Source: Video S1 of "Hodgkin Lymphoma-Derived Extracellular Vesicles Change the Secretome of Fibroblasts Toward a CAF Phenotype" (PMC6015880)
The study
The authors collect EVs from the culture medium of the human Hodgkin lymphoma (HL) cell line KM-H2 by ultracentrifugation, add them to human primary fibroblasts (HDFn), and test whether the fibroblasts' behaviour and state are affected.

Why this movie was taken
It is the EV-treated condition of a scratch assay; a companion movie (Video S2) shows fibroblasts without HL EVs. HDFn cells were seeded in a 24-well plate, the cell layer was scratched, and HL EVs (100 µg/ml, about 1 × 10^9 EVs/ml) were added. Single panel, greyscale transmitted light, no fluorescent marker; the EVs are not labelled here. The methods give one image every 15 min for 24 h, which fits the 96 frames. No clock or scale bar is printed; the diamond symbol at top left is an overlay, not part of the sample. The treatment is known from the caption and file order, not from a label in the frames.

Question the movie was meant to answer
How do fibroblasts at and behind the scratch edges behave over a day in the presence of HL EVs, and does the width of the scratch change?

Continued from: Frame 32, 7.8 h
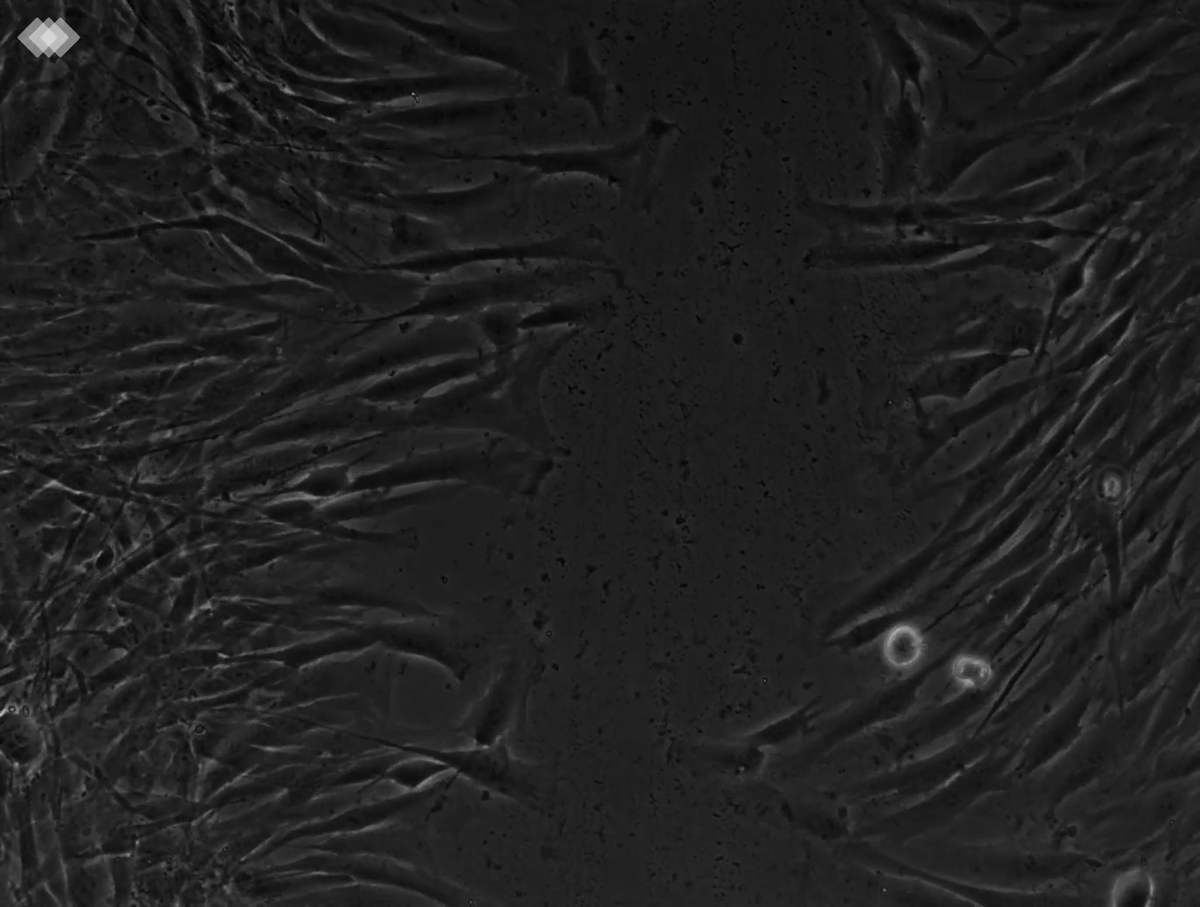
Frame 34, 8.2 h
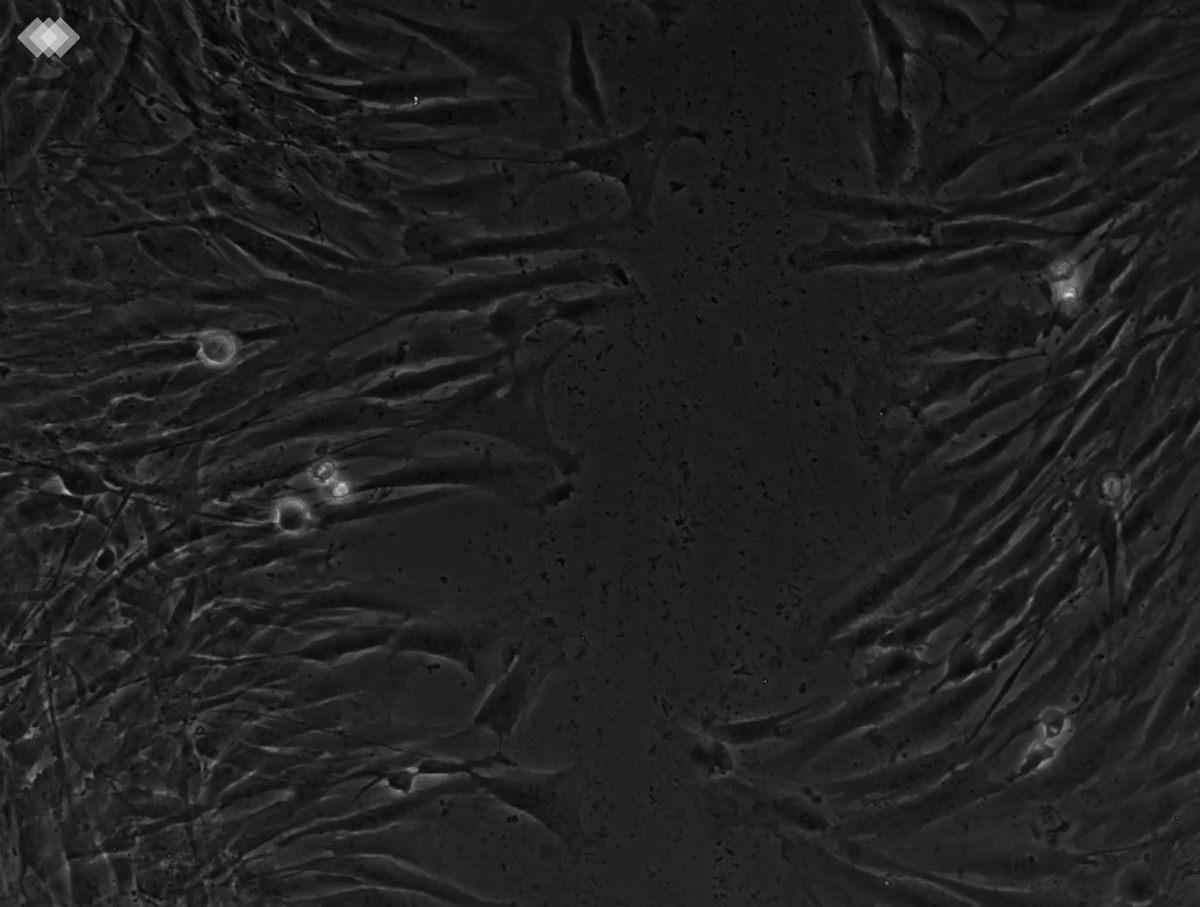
The fibroblasts are dividing in a cluster while the fronts keep moving. Near the facing margin, the clean sphere becomes two touching bodies by 8.0 h and flat cells by 8.2 h, and the lobed neighbour resolves into two dark, spreading bodies. Both were therefore probably dividing, not blebbing in death. Two cells farther back round up by 8.0 h and look paired by 8.2 h, as does one behind the opposite margin, where two more have just rounded. On that side, a cell just behind the lower leader is also a sphere at 8.0 h and already spreading at 8.2 h. One body becomes two within a single 15-minute interval, so anaphase and cytokinesis are probably that fast, and integrin adhesions rebuild almost as quickly. These cells were probably already in S or G2 at scratching; an EV effect on mitotic timing cannot be judged here.

At the uneven margin, the upper edge cell broadens from a dark tip into a multi-pointed front with concave edges, probably actin arcs strung between new adhesions. Lower down, a leader's front widens while a facing cell moves its body forward, narrowing the gap most there.

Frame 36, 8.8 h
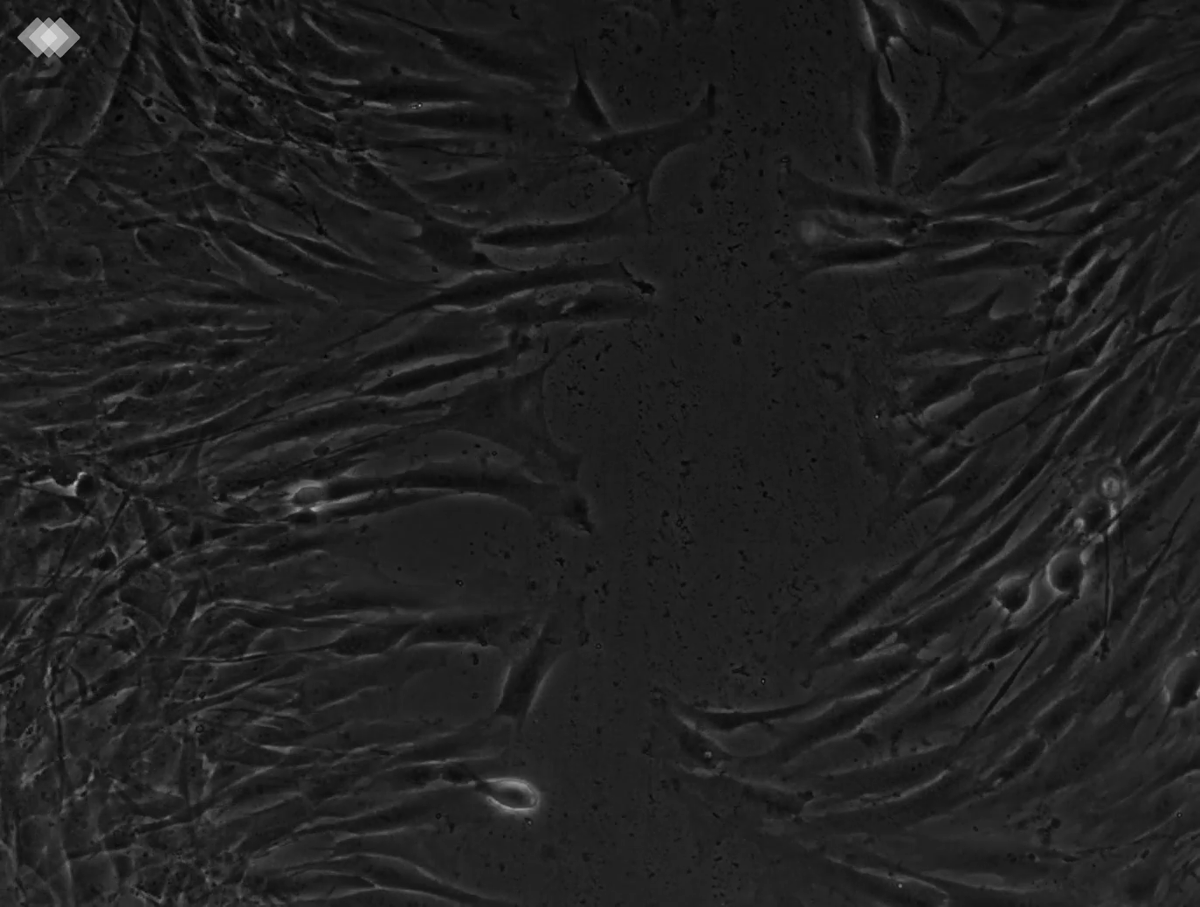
The lower leader at the uneven margin abruptly gives up its broad front. It is still fanned out at 8.5 h, but by 8.8 h it is a bright oval tethered to the cells behind, so adhesion release and cortical contraction were fast. Mitotic rounding is likely, but a retraction or detachment looks similar until daughters appear. The gap reopens locally, though the facing cell extends a pointed tip.

Behind this margin, one rounded fibroblast becomes two touching bodies by 8.5 h, and one of them is already darkening by 8.8 h; the other rounded cell becomes lobed, then flattens, consistent with division. The previous pairs on both sides also flatten. Behind the facing margin, three more cells round between 8.5 and 8.8 h, probably entering mitosis, so division continues in overlapping waves.

Elsewhere, several leading tips edge forward, while the upper multi-pointed cell turns one arm along the wound, probably testing new adhesion sites rather than advancing directly.

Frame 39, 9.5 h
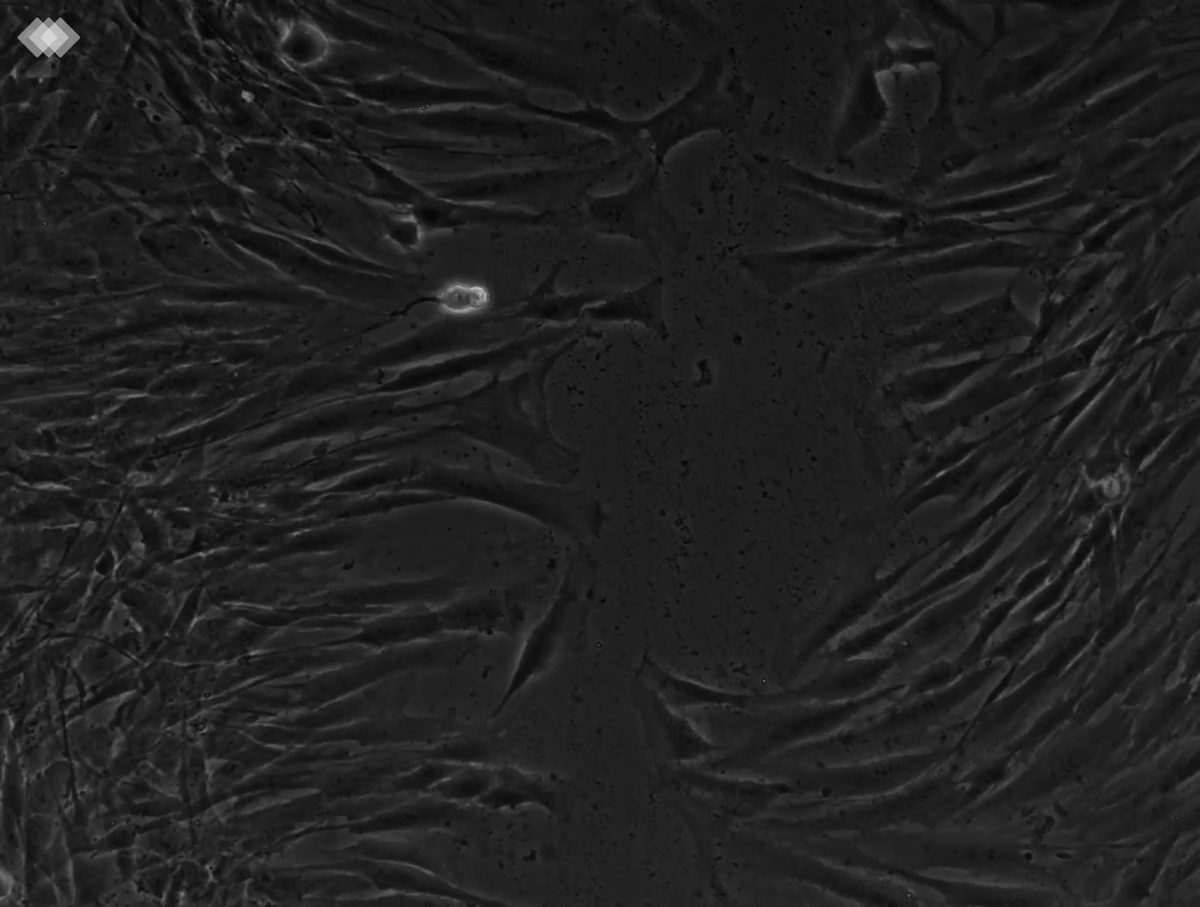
The lower leader's collapse was mitosis, not detachment: it becomes a sphere by 9.0 h, shows two bodies by 9.2 h, and its apparent daughters are flat and reaching into the gap by 9.5 h. The three cells that rounded behind the facing margin also pair and flatten.

Division now hits the front itself. A long edge spindle still stretches to the wound at 9.0 h, but by 9.2 h it is a sphere well behind its old tip, holding a thin rear strand. By 9.5 h it has two lobes in line with that strand. In other cultured cells, such retraction fibres orient the mitotic spindle through cortical cues, which may explain division along the former migration axis. A neighbour with a widened front continues to occupy the edge.

Across the upper gap, another rounded cell divides and respreads. Nearby, the multi-pointed cell and two facing processes extend toward each other, making closure most advanced there. Migration and division still cannot be attributed to the EVs.

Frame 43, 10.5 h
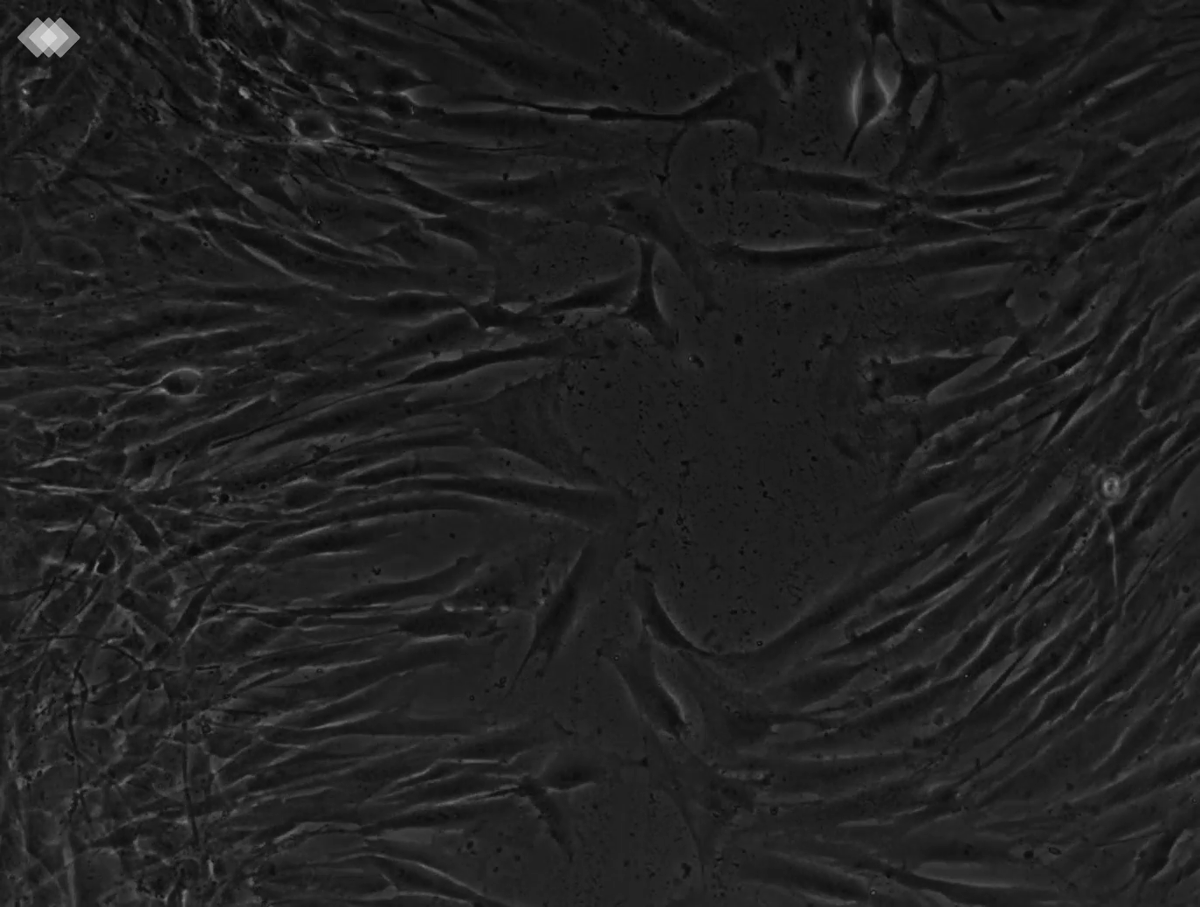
The two fibroblast fronts are now close to bridging the wound. In the upper gap, an edge cell spreads a thin sheet across to a facing tapered process, and the two appear to touch, although transmitted light cannot show whether they form a junction or merely overlap. Lower down, a pointed cell from the facing margin sweeps its tip along the wound toward the opposite leader. It leaves a long concave edge, probably an actin arc under tension, while its neighbour's body follows. The wider space between these sites remains open, so closure is patchy, set by individual leaders rather than an advancing sheet. The fan-fronted upper cell turns along the wound, perhaps after meeting neighbours.

The edge spindle's two lobes flatten into elongated bodies by 9.8 h and merge into the layer by 10.5 h, confirming mitosis. Behind it, another fibroblast becomes a sphere at 10.0 h, lobed at 10.2 h and flat by 10.5 h, probably having divided. Several more begin rounding, but a small body among the facing cells stays round without daughters, perhaps dead or loosely attached.

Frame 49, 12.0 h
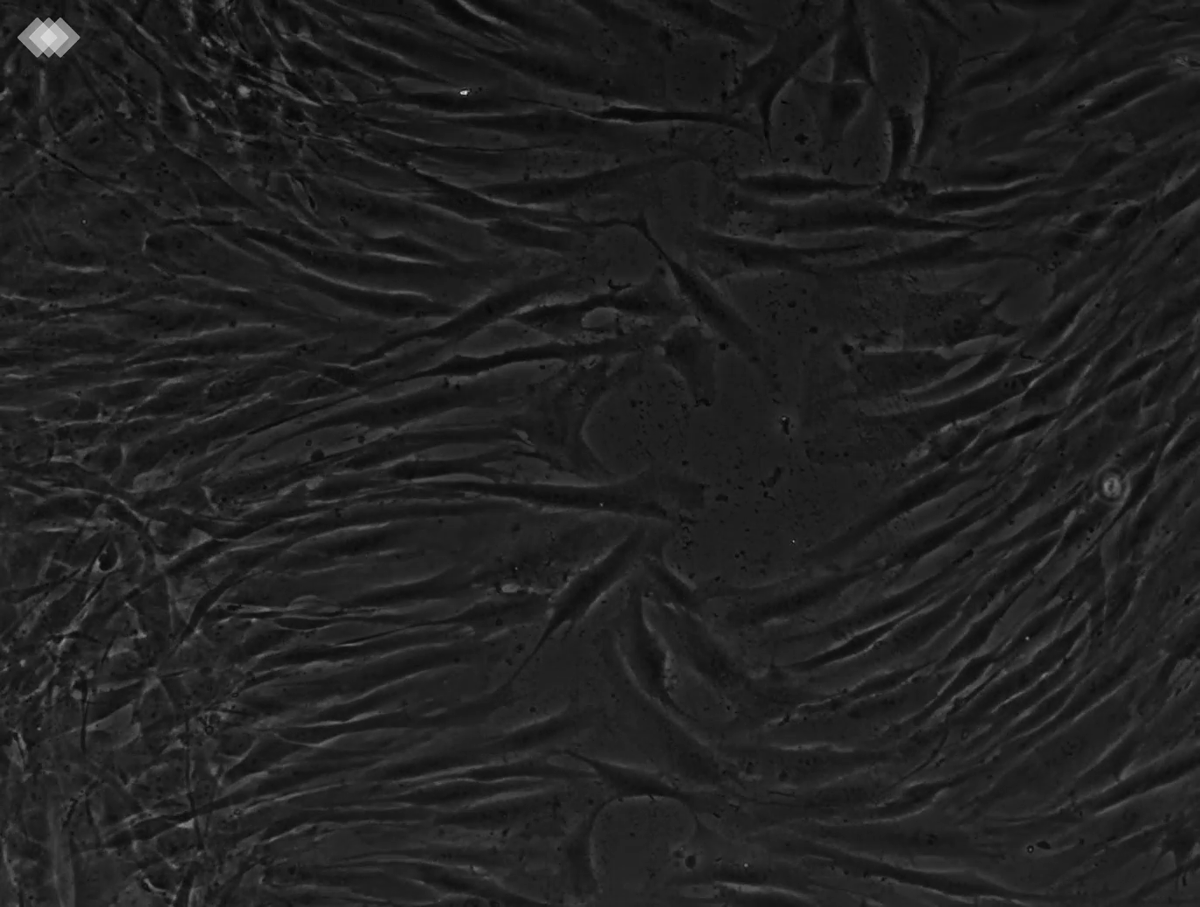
The fibroblast fronts now meet along much of the wound, leaving an enclosed central space and smaller pockets. In the upper gap, spindles from both margins interleave. The cell that first bridged there draws in its thin sheet by 11.2 h and becomes a long spindle pointing into the central space, while the smaller fan-fronted cell behind it shortens into a compact, dark body. Its first contact was therefore a passing one, and other cells hold the bridge. Lower down, the facing cells fill in beneath their long concave edge and press against the opposite leader, which pushes a broad tip into the central space. Near the bottom, cells curve around a rounded pocket with a smooth edge from 11.0 h. Its border is probably under actomyosin tension, but the pocket narrows by only about a tenth in the next hour, so there is little evidence of purse-string closure.

Division continues even as free edge disappears. A cell at the upper facing margin rounds by 10.8 h, forms two bodies by 11.0 h and respreads by 11.2 h. Two behind the opposite margin bleb at 10.8 h but largely flatten by 11.0 h, favouring cytokinesis over death. The persistent round body among the facing cells is unchanged.

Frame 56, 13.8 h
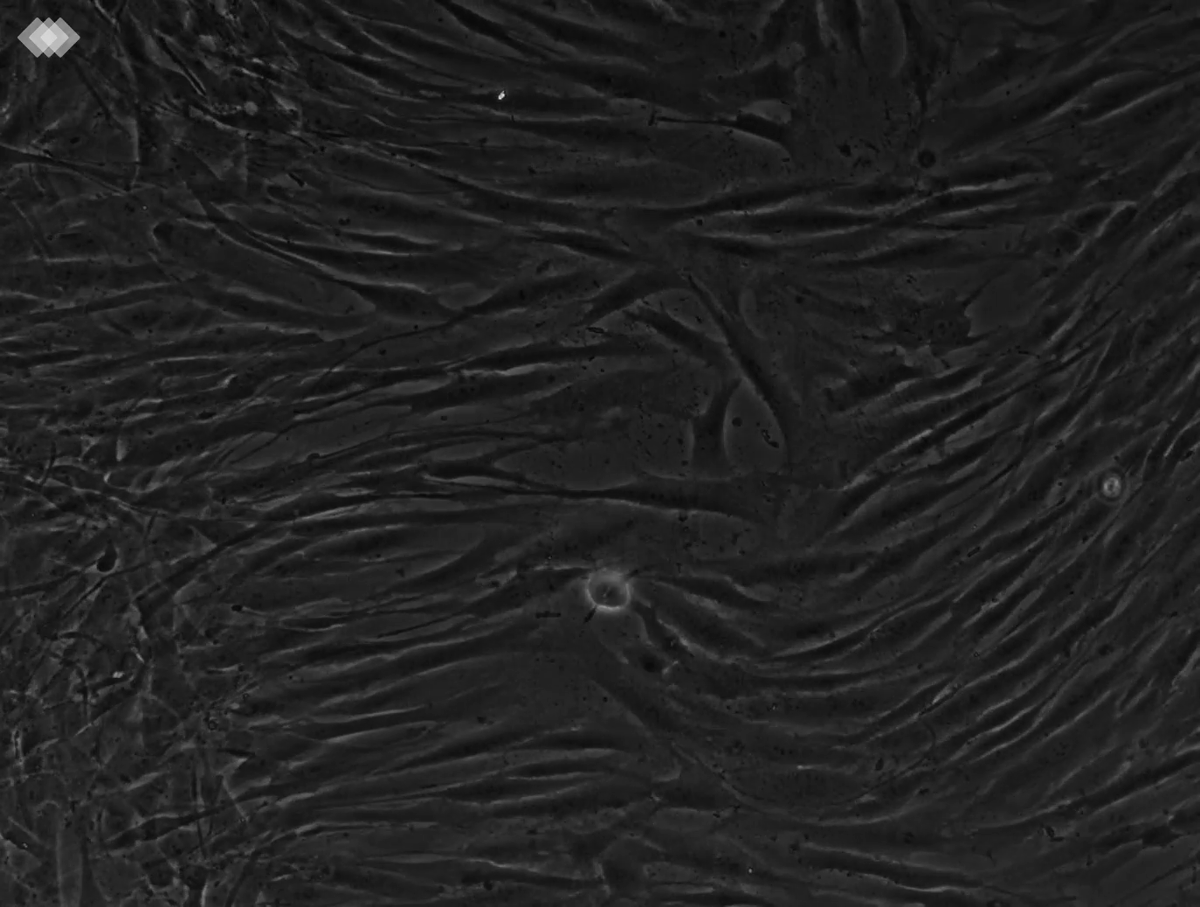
The fibroblasts have nearly closed the wound, leaving only small pockets between their bodies. The main leader drives its broad tip across the central space and meets the facing margin by about 13.5 h, while the cell that first bridged the upper gap extends down toward it as a long spindle, splitting the space. A smaller cell between them, probably the former fan-fronted one, stretches between contacts along concave edges, probably tensed actin arcs. Residue clumps at the leader's tip and thins from the bed, so advancing cells probably sweep it along; uptake cannot be shown. The lower rounded pocket fills by 13.0 h, most likely by cytoplasm spreading over it, although some edge contraction remains possible.

Cells within the former wound still divide despite renewed contact. One thickens by 12.5 h, becomes a sphere by 13.2 h, two bodies by 13.5 h, and apparently flattens by 13.8 h. Its spindle-shaped neighbour then rounds within 15 minutes, probably entering mitosis. These later divisions could include cells that entered S phase after scratching, but an EV contribution cannot be separated here.

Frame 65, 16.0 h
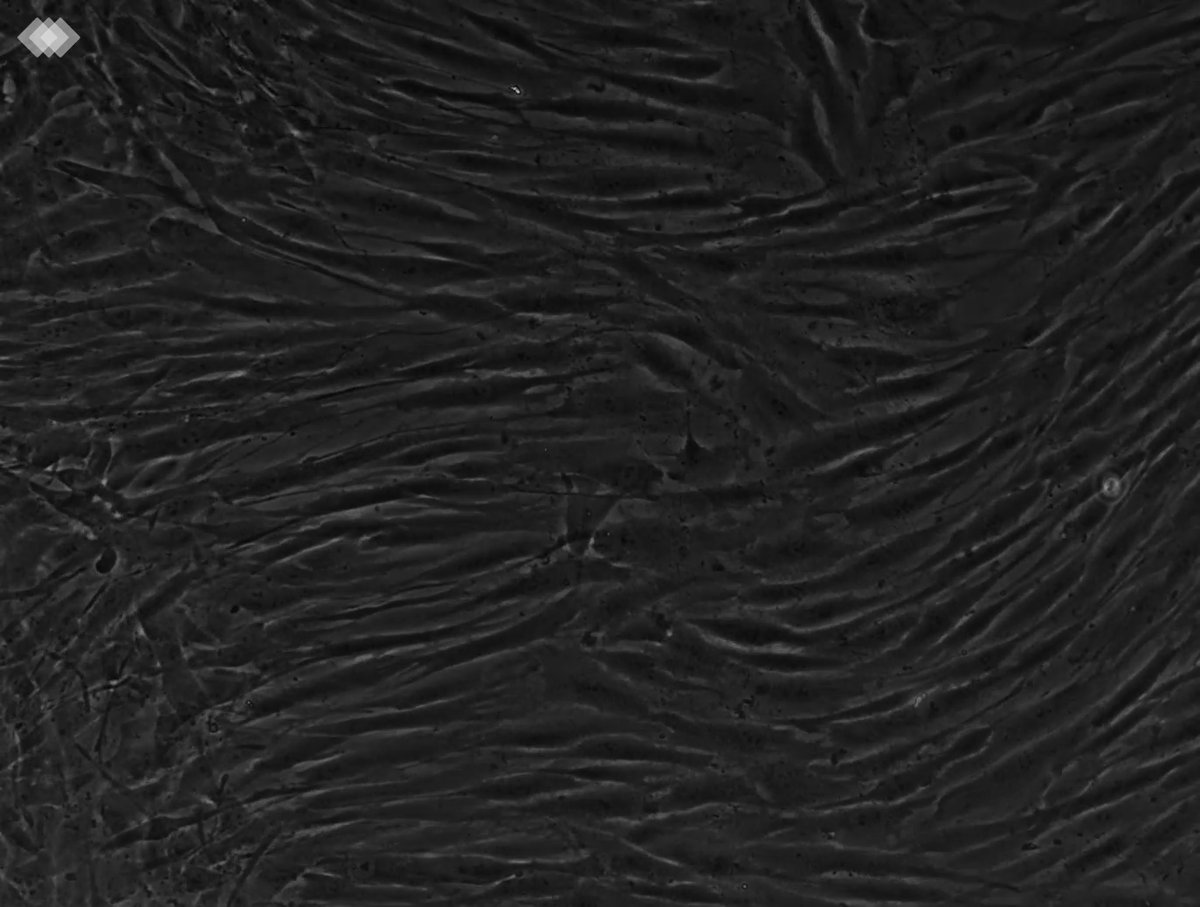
The wound is now essentially closed, and the fibroblasts shift from invading free surface to packing and aligning as one layer. The space on one side of the small concave-edged cell is covered by about 15.0 h. The oval pocket on its other side narrows from 14.5 h but keeps an outline until about 15.8 h, the last trace of open surface in the centre, leaving that cell as a dark triangle with a thin process. By 16.0 h, spindles run almost continuously across the former gap. In other fibroblast cultures, collisions and steric crowding produce such alignment, with contact inhibition of locomotion suppressing protrusion at cell-cell contacts. Near the upper edge, several spindles push into the last sparse patch, across the grain of their neighbours, so motility persists where space remains.

The rounded cell becomes two bodies at 14.0 h and flattens by 14.5 h, confirming mitosis. A dark cell, possibly one daughter, then stretches across the grain by 15.0 h and narrows by 16.0 h, as if being squeezed into line. Another fibroblast behind the uneven margin is spherical at 15.0 h and flattening by 15.2 h, probably dividing, although its daughters are not resolved. Closure by this time gives a rate to compare with untreated cells, not proof of an EV effect.

